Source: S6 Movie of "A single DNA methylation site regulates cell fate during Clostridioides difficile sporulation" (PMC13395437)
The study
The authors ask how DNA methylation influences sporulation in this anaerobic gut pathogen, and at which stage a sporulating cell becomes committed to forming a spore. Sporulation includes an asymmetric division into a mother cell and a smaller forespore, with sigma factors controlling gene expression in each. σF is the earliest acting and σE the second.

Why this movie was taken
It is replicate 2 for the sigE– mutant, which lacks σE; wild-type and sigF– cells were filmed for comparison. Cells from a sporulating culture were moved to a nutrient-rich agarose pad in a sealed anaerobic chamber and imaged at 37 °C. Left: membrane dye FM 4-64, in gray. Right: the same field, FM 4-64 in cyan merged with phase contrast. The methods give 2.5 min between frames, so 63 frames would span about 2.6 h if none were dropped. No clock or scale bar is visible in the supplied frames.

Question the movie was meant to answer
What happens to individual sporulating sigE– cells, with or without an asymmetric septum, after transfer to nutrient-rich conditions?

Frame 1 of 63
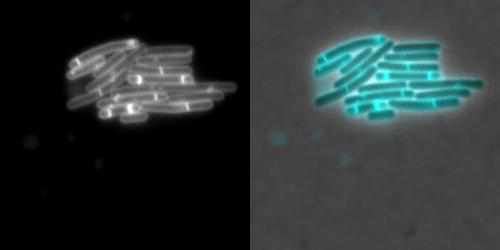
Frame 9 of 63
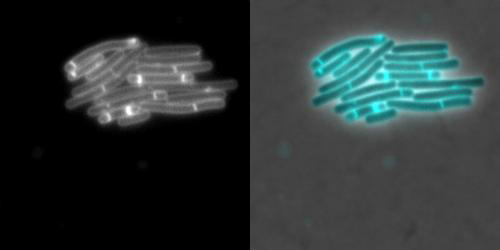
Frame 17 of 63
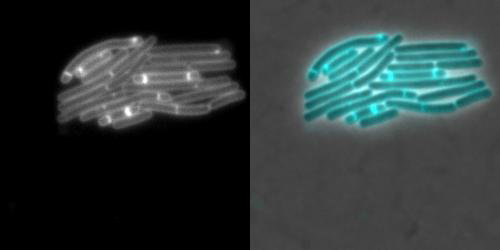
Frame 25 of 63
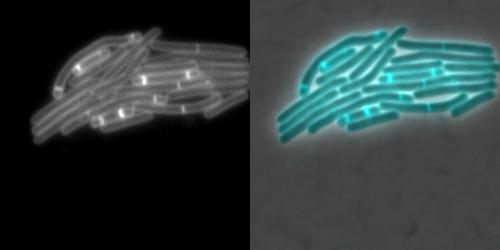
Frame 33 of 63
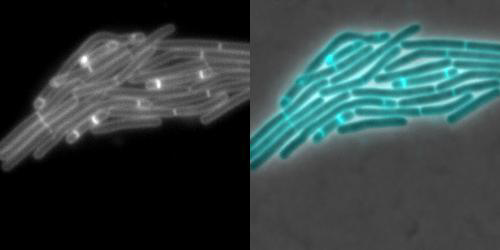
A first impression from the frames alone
One polar compartment of a disporic cell grows into a rod while the middle compartment stays arrested and the outer one barely enlarges. Seen: beyond an intense, persistent septum, the inner end compartment lengthens from about one to about three cell widths. The band-to-band distance of the middle compartment stays constant or shrinks, and the outer compartment enlarges only modestly. Neither end compartment of the central disporic cell visibly does the same. Established: in sigE mutants, forespores stain strongly for DNA and the mother cell only diffusely. Inference: arrest is set compartment by compartment. A polar compartment with a complete chromosome and low or lost σF activity might return to growth, while a middle compartment depleted of DNA cannot. The growth is slower than in the vegetative lineage (about threefold in roughly 140 min, against a cycle of about 45 min), so it may be partial or late recovery. A forespore resuming rod growth without engulfment would complicate the idea that polar division commits the whole cell.

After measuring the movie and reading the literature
One end of an arrested sporulating cell regrows
In a single cell of a bacterial mutant stuck early in spore formation, which the paper marks as not resuming growth, one small end compartment doubled in length and apparently came away as a rod while the middle compartment shrank and the other end barely changed.

This is one event: 1 of 6 end compartments, in 1 of 3 sigE- disporic cells followed, and 0 of 1 in the second sigE- movie. The tests that would give its cause (DNA stain, σF reporter, wall label) do not exist for this movie.

The mutant can switch on σF but not σE, and often builds septa at both ends. The source paper says divided sigE- cells do not return to growth in rich medium, and S12 Fig marks this very cell so through 135 min. Fig 6 concerns WT σF-reporter cells.

Seen: the inner end compartment lengthened steadily from 10.2 to 20.5 px in frames 1-47, about 115 min, half the pace of the adjacent vegetative cell (26.2 to 51.8 px in 60 min). It lies as a phase-dark rod beside the septum at frames 50-52. A similar rod is free at frames 59-61, but the bright remnant hides it in between, so I claim two-fold growth, not three-fold. The middle compartment held 20-23 px, lost 22% between frames 45 and 47 as its lumen stain rose, and a bright sphere then appears in its place. The outer compartment gained 20% and detached as an ovoid.

Against a general rule: the central disporic cell changed its septum spacing only from 43.1 to 45.3 px and showed no end outgrowth. The S5 disporic cell was static at both ends, and a freed ovoid there did not elongate.

Inferred: the growing body is a forespore. It began at under half a vegetative length, matched the opposite end and sat behind a saturated septum. A short sister cell abutting a single-septum sporangium remains the main rival, about 25%. Tilt is unlikely because the middle kept its length while the end grew. In one sigF- cell, end compartments grew and the middle broke down, so such compartments can regrow when σF is absent. This one may have had little or no σF activity; that is untested, as is the idea that DNA content sets each compartment's fate. DNA alone does not explain the five ends that stayed short.

Known: in B. subtilis lacking σF, the two forespores flanking an empty middle can resume growth in rich medium, and 47 of 49 aborted-forespore cells became rods (PMC5104909). What is left as new is one apparent case in C. difficile able to make σF, in a cell the paper scores as non-growing. It qualifies whole-cell scoring; it does not overturn the paper's conclusion. The growing compartment was not seen to divide.

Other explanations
1. A separate short sister or vegetative cell abutting a single-septum sporangium (about 25%). For: S5 has sporangia end to end with sisters; the rod separates cleanly at f50-52; another cell touches its end. Against: starting size, slow growth, very bright shared septum. Not excluded without wall label.
2. Tilt, or fading septum glare uncovering a fixed compartment (about 7%). For: FM saturates at the septum early, and the cell tips over at f52-53. Against: phase and FM ends agree at f1 after the 3 px panel offset, and the rise is smooth to f47 while the middle stays 20-23 px until f45.
3. Swelling (about 3%). Against: gain is in length over two hours; the other end gains only 20%.
Why only one end grew: the first reader's DNA plus low sigma-F idea is compatible and untested. DNA content alone does not predict that the other five ends stay short; low or absent sigma-F in one compartment could, but that is inference.

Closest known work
PMC5104909 (opened) is nearest. It states, citing Dworkin and Losick 2005 (not opened), that B. subtilis cells lacking sigma-F end with an empty middle flanked by two forespores, each with a full chromosome, and that these forespores can resume growth in rich medium. It also shows 47 of 49 aborted-forespore 'dwarf' cells becoming rods, many dividing after 2.5-4 h, mostly without sigma-F activity, and cites Narula 2012 that cells can still abort before sigma-E is active. Same: a forespore-sized compartment regrows beside a dead-end middle. Different: B. subtilis, sigma-F absent or inactive. Left as new: one such event in C. difficile sigE-, which can make sigma-F, contrary to the arrow in S12.
PMC3789829 (passage read): static disporic sigF and sigE C. difficile cells; no return to growth in that passage.
PMC13395437 (source; passages and figures read): scores this cell as not resuming.
PMC7780723 (passage search only): nothing on commitment returned.

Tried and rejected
Phase thresholding of the free rod and ovoid failed because cells merge. First track and crop of the central cell were wrong, redone in a check. Panel offset about 3 px. Frame-by-frame continuity check f48-59: rod obscured f53-58, so growth after f52 is not counted. Septum-brightness check shows a set of very bright maxima but cannot by itself separate polar from division septa. Searches 21-23, 26-28, 31, 32, 37 found no open paper showing polar-compartment regrowth in a sigE mutant; the search matches titles and abstracts only.

